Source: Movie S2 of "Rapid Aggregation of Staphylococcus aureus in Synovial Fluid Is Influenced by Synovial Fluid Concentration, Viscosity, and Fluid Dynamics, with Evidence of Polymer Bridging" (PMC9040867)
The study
The authors put S. aureus into conditions that imitate a joint after surgery, varying exposure time, synovial fluid concentration, viscosity and fluid movement, and use imaging to test whether and how these affect the arrangement of the bacteria.

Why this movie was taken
It records the first hour after bacteria meet bovine synovial fluid, here 10% in phosphate-buffered saline (PBS). Companion movies show PBS alone and 10% human serum in PBS. The bacteria are GFP-expressing S. aureus (green); the methods give the strain for confocal work as AH1726, a methicillin-resistant LAC strain. GFP marks the cells themselves; the fluid is not labelled. The methods describe washed cells in a glass-bottomed dish at room temperature, viewed by confocal microscopy at ×60 with an additional ×2 zoom. Single panel, one image every 1 min for 1 h (60 frames), no printed clock. Scale bar 10 µm.

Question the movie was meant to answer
Does the size or arrangement of groups of bacteria change during the first hour in 10% synovial fluid, and if so, how soon and into what shapes?

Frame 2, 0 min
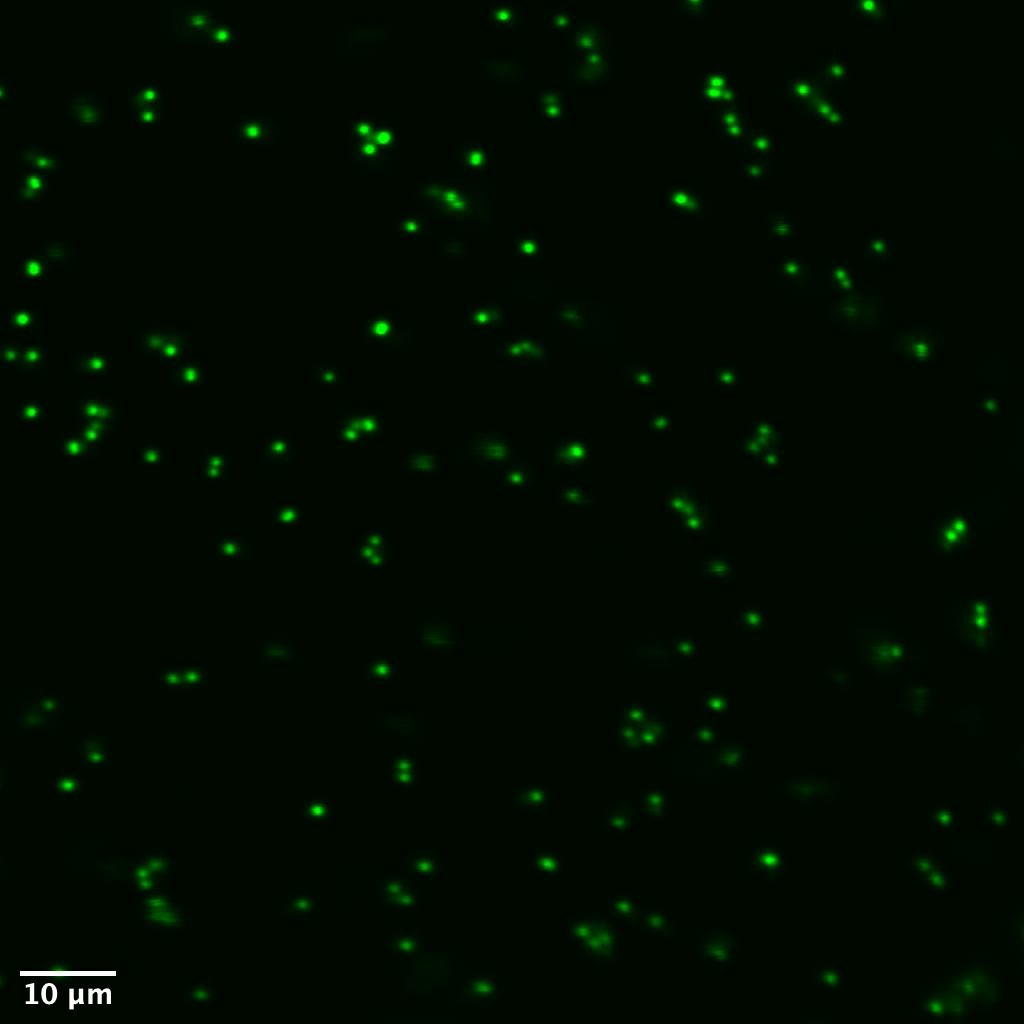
The cells are *Staphylococcus aureus*, non-motile cocci about 1 µm across that carry GFP inside, so the signal reports the bacteria while the fluid proteins around them stay unseen. Cocci divide in successive planes and daughters often stay joined at the wall, so even washed cells come as singles, pairs and small packets. Lacking flagella, they meet only through Brownian motion, settling and fluid drift. From other work, synovial fluid supplies fibrinogen and fibronectin, which wall-anchored adhesins such as ClfA and the FnBPs bind, letting one host protein bridge two cells; hyaluronan adds viscosity and may crowd cells together. The movie asks whether 10% fluid makes such encounters stick. Cells in nutrient-poor buffer at room temperature should divide little, so rapid enlargement of groups would point to capture rather than growth.

At this point the population is dispersed. Most cocci lie alone or in pairs, with scattered groups of roughly three to six, mostly under 5 µm across, separated by wide empty gaps. These small groups could be undivided siblings or very early contacts; one frame cannot tell. Faint, blurred cells lie outside the focal plane and are probably still suspended, a reserve that could settle and join the others.

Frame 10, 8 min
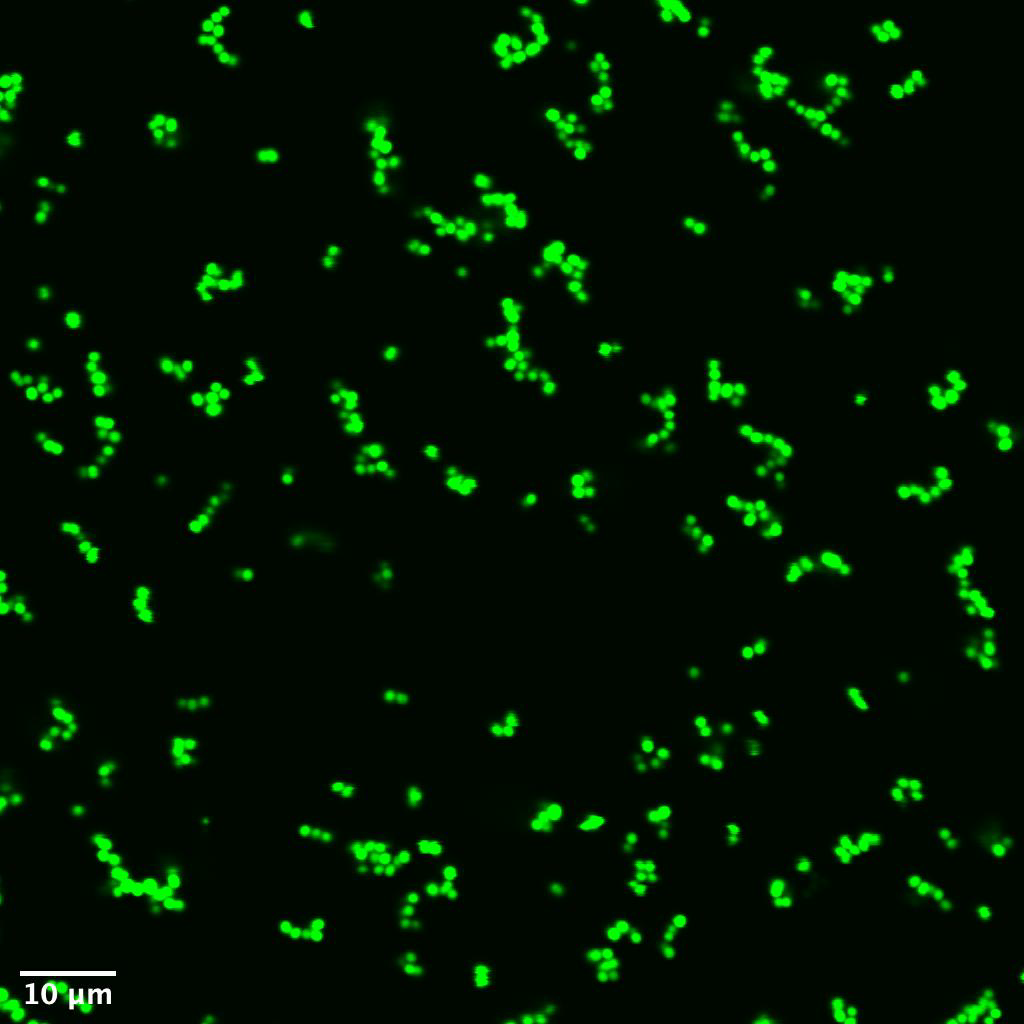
The cocci are already sticking to one another. Between 1 and 8 min, the share of in-focus cells in touching groups of five or more rises from about a fifth to over half, mostly as open strings and branched groups of roughly 5 to 15 cells, the longest about 12 µm. Growth cannot explain this, since *S. aureus* needs over 20 minutes to double even in rich, warm medium. Capture can: small groups persist, gain singles and pairs, and by 5 to 7 minutes neighbouring groups have joined end to end or side to side. Cells in focus also rise from about 270 to 450, so settling probably supplies recruits. The sharp brightening in the first minute looks like a focus or exposure change, not new GFP, and a smaller one near 7 min exaggerates part of the rise.

Not every first contact holds: right of centre, a short chain joined to a group at 3 min stands apart from it at 4. Even so, the open shapes suggest that contacts which last stay where cells first touched instead of rolling into compact packets. That fits strong, short-range bridging, probably by fibrinogen or fibronectin, though neither is visible here. Singles and pairs remain, so aggregation is incomplete.

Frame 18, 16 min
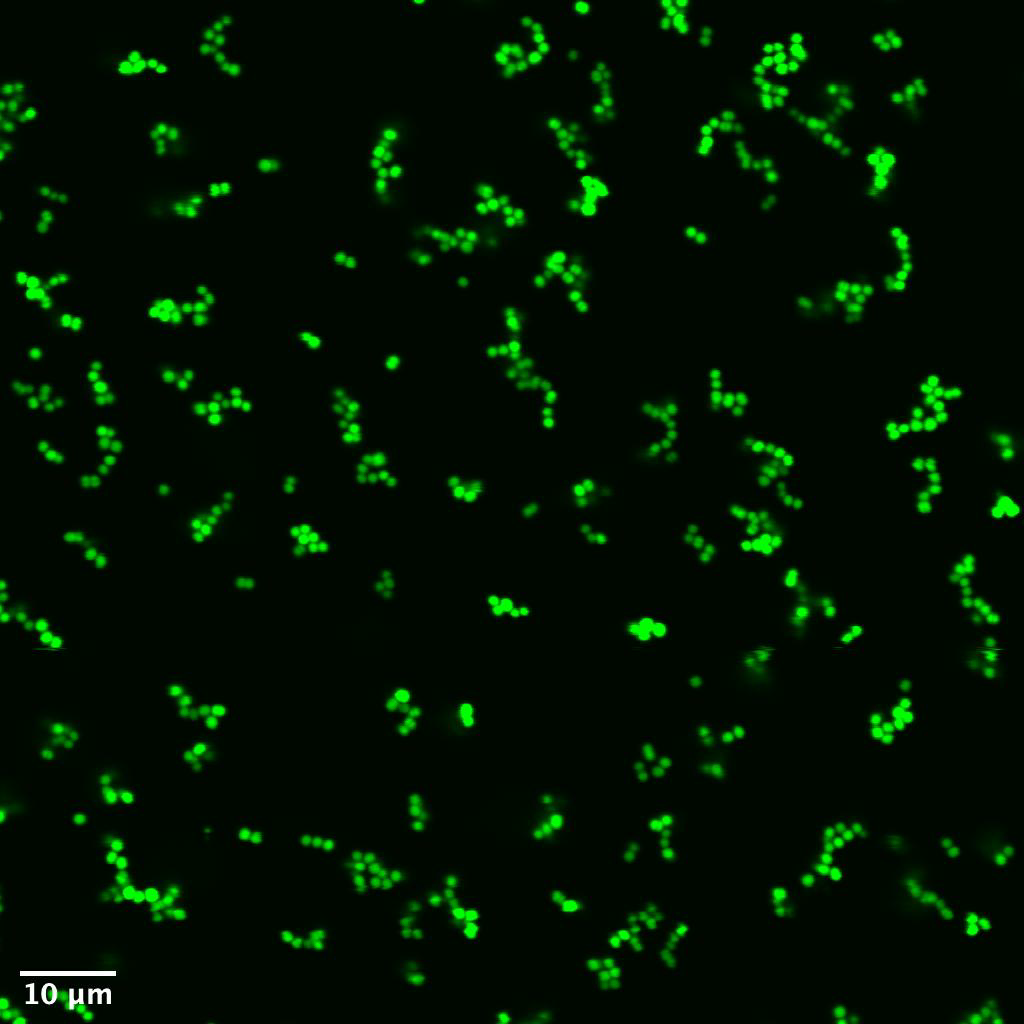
Aggregation continues, but now mostly by piecewise additions to groups that hardly move. Many strings and branches keep almost the same cell arrangement for eight minutes, so their contacts are firm and they have probably also stuck to the glass. Mobile clusters do the joining: a passing pair extends the lower end of the long central string by 11 min, a compact group docks against a branched one at 12 min, and by 15 min two neighbours have fused into a branched chain of about a dozen cells.

Several newcomers appear already as groups of six to eight, which suggests that cells also aggregate above the focal plane, then settle or drift in. They outshine the residents, probably because residents have bleached, not because they lost GFP.

Some loosely held groups still pivot or tilt, yet none rounds up fully. Most groups remain at 5 to 15 cells, with wide gaps, perhaps because anchored neighbours can no longer meet.

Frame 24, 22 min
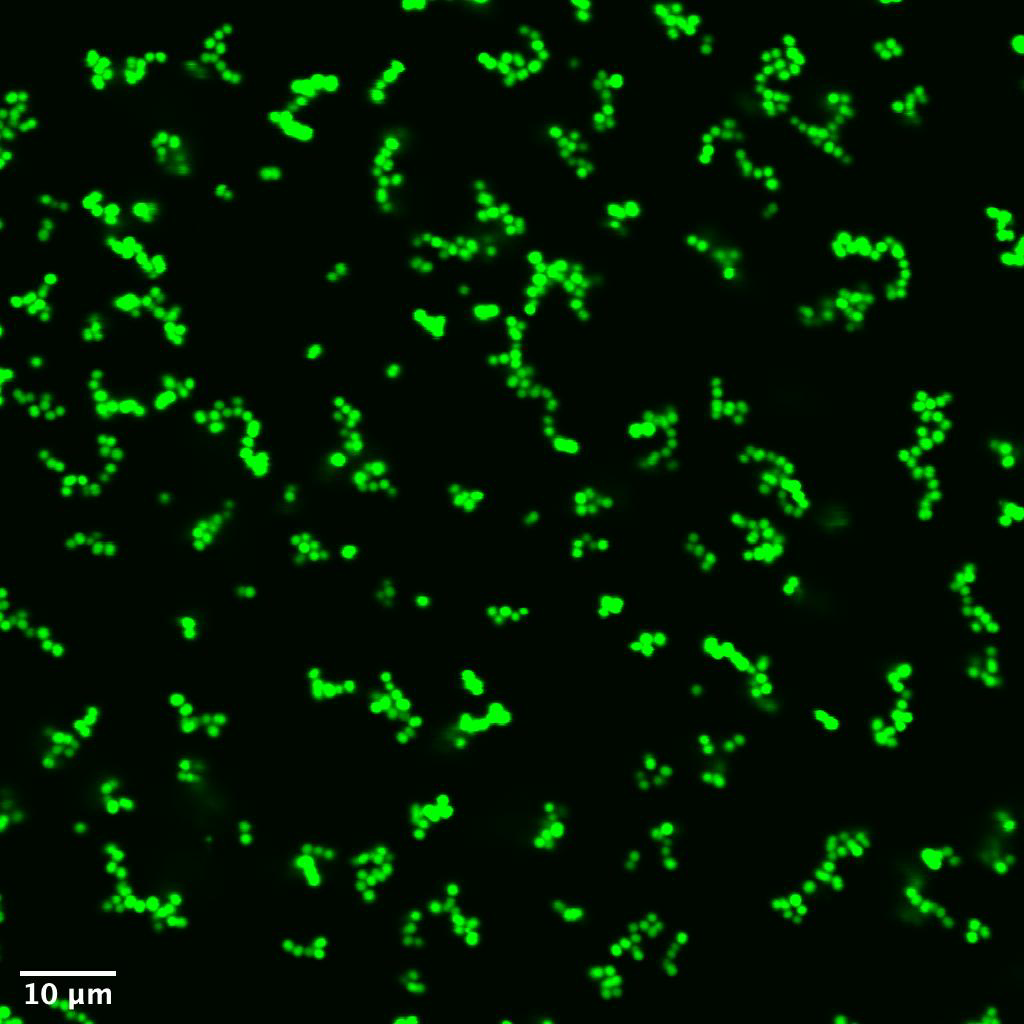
Aggregation now proceeds largely by clusters joining clusters, so a few groups exceed the earlier 5 to 15 cells. Settled strings mostly keep their shape and serve as docking sites for multicellular newcomers. Near the upper right, a compact group swings onto the tip of a chain by 18 min, making a hook, while two neighbours along the right side close their gap into a zigzag about 13 µm long. An arc on the left gains a bright pair at one end by 19 min and a whole cluster by 21 min.

By 22 min, newcomers docked on the group above the central string reach to within about one cell of it, but a narrow gap remains; a join there would span about 20 µm. A passing cluster also touches the string's lower end at 22 min, too recently to count as a capture. The zigzag shows that settled neighbours can still meet, so anchoring limits growth less than I suggested.

End-on joining without rounding up yields longer, branched shapes. Protruding ends probably intercept drifting clusters first, and firm protein bridges then resist rearrangement. Some isolated pairs remain uncaptured.

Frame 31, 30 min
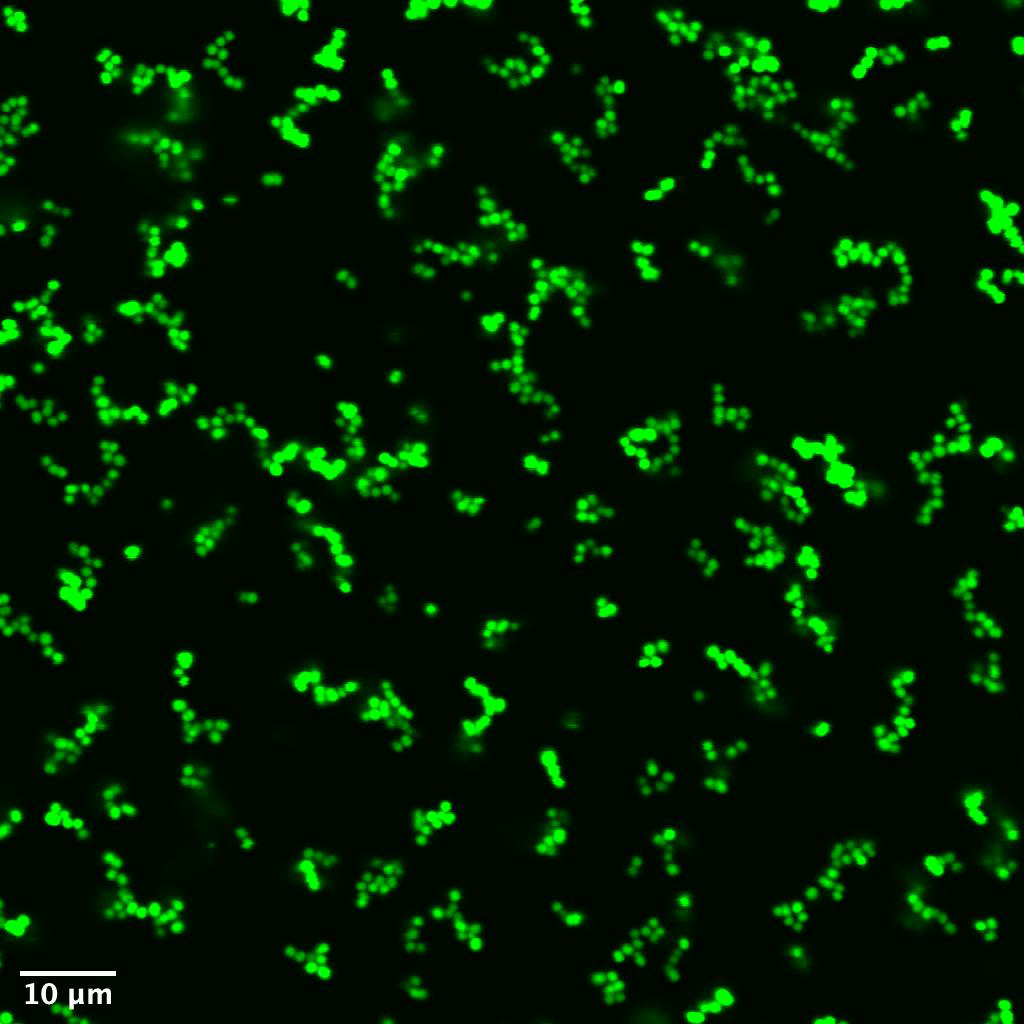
Suspended clusters still drive aggregation, and landing between settled groups, they can weld several together within minutes. Left of centre, a blurred cluster nears the focal plane at 23 min, sharp newcomers drop into the neighbouring gaps at 24, and by 25 an arc and two separate groups form one branched chain about 24 µm long, which holds to 30. A similar cluster descends beside the right-hand arc between 28 and 30 min. Near the upper edge, a compact group above the hook gains a neighbour and becomes a broader, denser network, while the hook keeps its shape.

Some contacts give way or hinge, so I overstated how firmly bridges prevent rearrangement. The cluster that touched the lower end of the central string at 22 min has moved off by 23, so it was never captured. The pair held at that end since 11 min swings sideways at 30 min, and a gap opens behind it. The right-hand zigzag bends as its upper arm swings out, and a short chain at lower left pivots before joining a landed cluster. Attachments with few bridges probably act as hinges or break, whereas cells with several contacts, or stuck to the glass, stay put.

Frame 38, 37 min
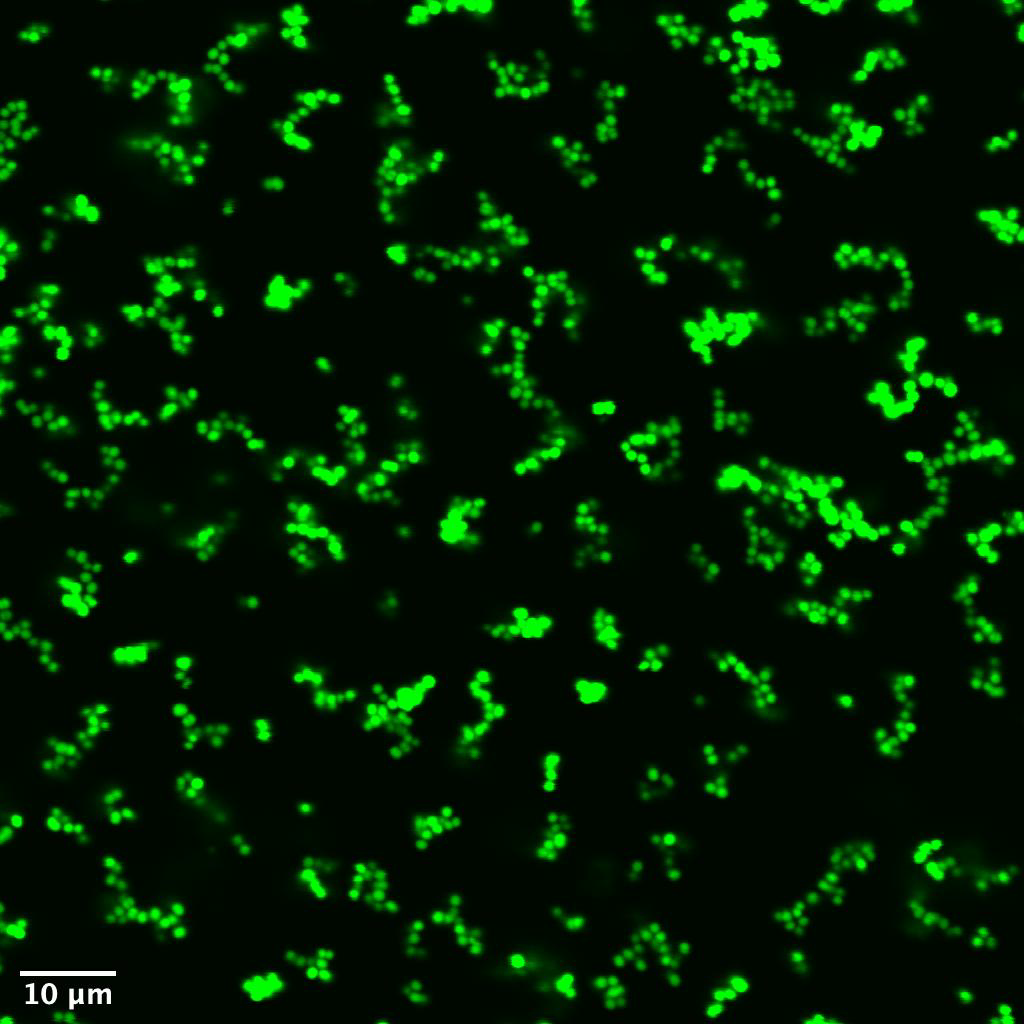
Aggregation now builds larger networks, because suspended groups keep growing before they dock. Right of centre, the bright cluster slides against the adjoining arc by 32 min, and another group joins its far end by 34, giving a dense aggregate about 17 µm long. By 36 to 37 min newcomers at the tip of the right-hand chain nearly close the remaining gap, which would make a network of about 30 µm. Above, what looks like one drifting cluster enlarges between 31 and 37 min, while smaller groups meet at 37 min to form an open, branched hook.

Near the lower end of the central string, the cluster that failed to stick at 22 min merges with an arriving branched group by 33 min, and by 35 this larger group appears to reach the string, so a failed first contact and the loss of its end pair did not stop its growth. The left-hand 24 µm chain dims at one link by 37 min, but a blurred trace still joins its two parts, so the link has probably arched out of focus rather than broken.

Several newcomers look more compact than settled strings. Free clusters may fold while they tumble, or stand several cells deep, whereas cells held on glass keep their open arrangement.

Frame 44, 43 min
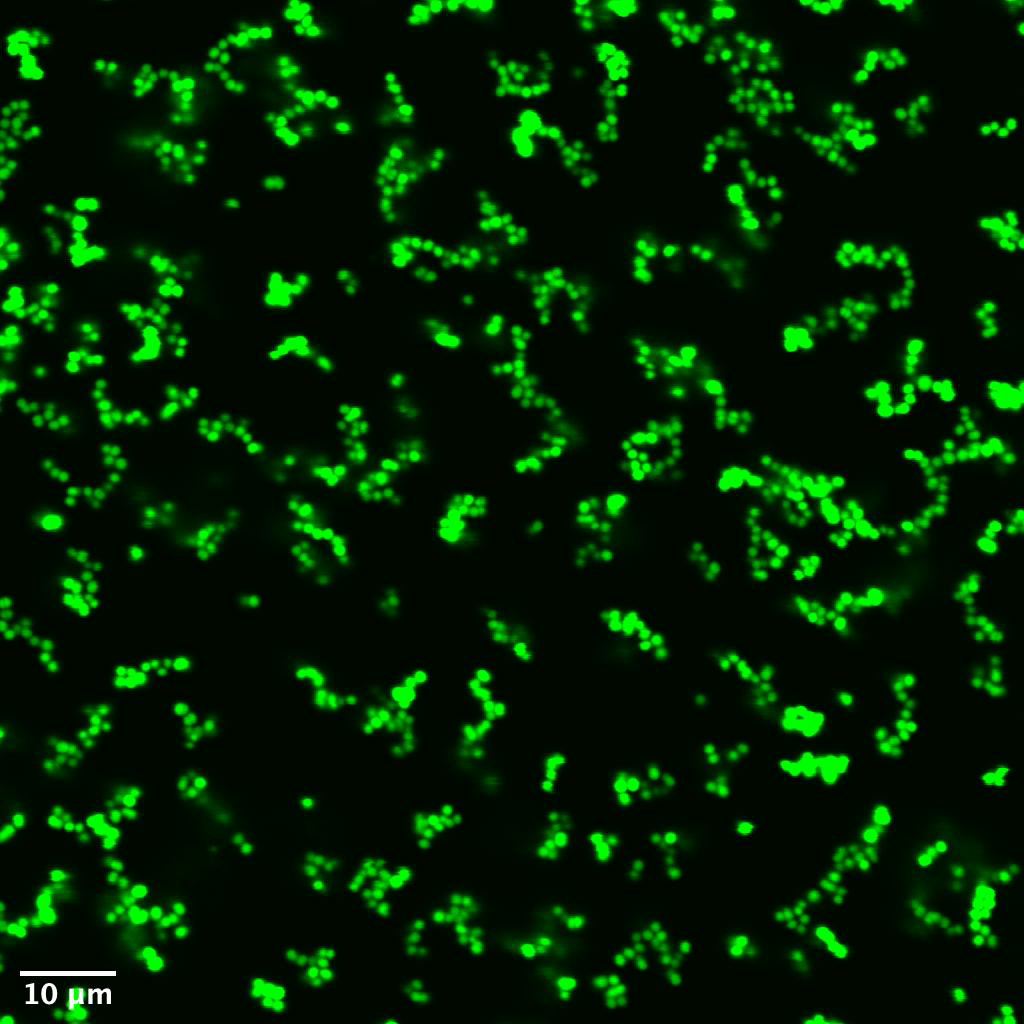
Aggregation continues through docking of ready-made clusters, and some of these now open out once they touch settled cells. Right of centre, the drifting cluster that had been enlarging reaches a small settled group at 39 to 40 min, is linked to it by 41, and by 43 has loosened into a dimmer, open chain about 14 µm long. I earlier suggested that free clusters fold into compact forms. This case fits better a branched cluster standing several cells deep, which tips and spreads toward the glass, although some cells may have detached or left focus.

Smaller joins follow the same rule: a bright group extends the long lower-right chain to about 15 µm by 38 min, and two neighbours below centre become one chain by 41. The large right-hand network mostly keeps its shape, so its contacts hold. Dense clusters that arrive at lower right between 41 and 43 min still lie separate, which shows that suspension continues to supply preassembled aggregates.

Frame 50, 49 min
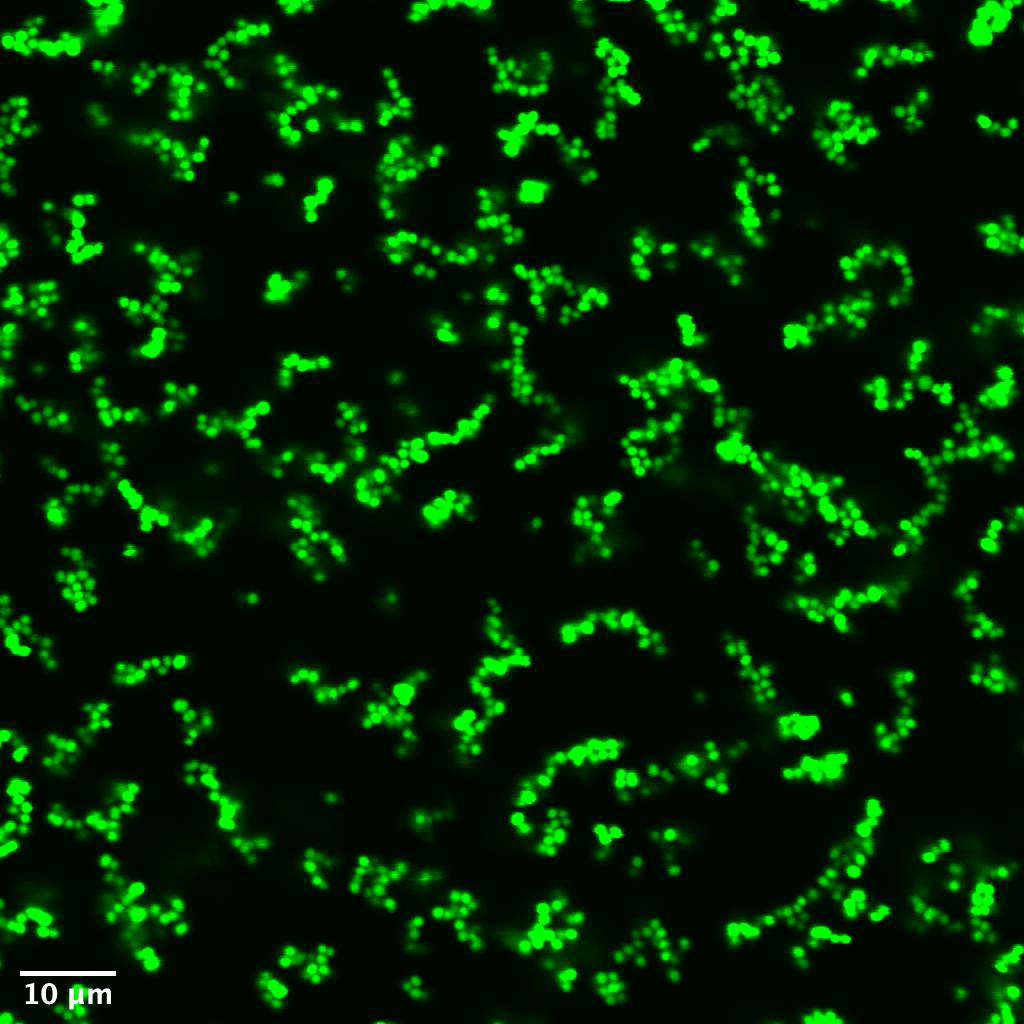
Suspended aggregates still supply the growth, and they now mostly lengthen settled groups or bridge them. Below centre, newcomers at 44 to 45 min join a short chain, which by 47 min curves toward a neighbouring group as an arc, with one pair of cells nearly closing the gap, about 17 µm in all. Just above, one newcomer lengthens the end of a string at 45 min and stays, while another hangs from its middle as a side branch at 45, swings off by 46 and has gone by 47, so landing does not ensure capture. To the left of these, two groups become one zigzag by 47 to 48 min, and at lower right a group docks end-on to the long chain by 47, stretching it to about 20 µm.

A chain 6 to 7 µm long arrives near centre at 45 min, bends and turns, and by 49 min has docked end-on to a settled group. Free aggregates can therefore be extended and flexible; compactness, which I stressed earlier, is only one form. Its bends suggest that contacts between cells hold while pivoting.

The large right-hand network appears to meet the chain above it by 48 to 49 min, giving about 33 µm, though only faint cells make the contact. A few isolated pairs and a small packet keep their positions uncaptured, probably stuck to the glass.

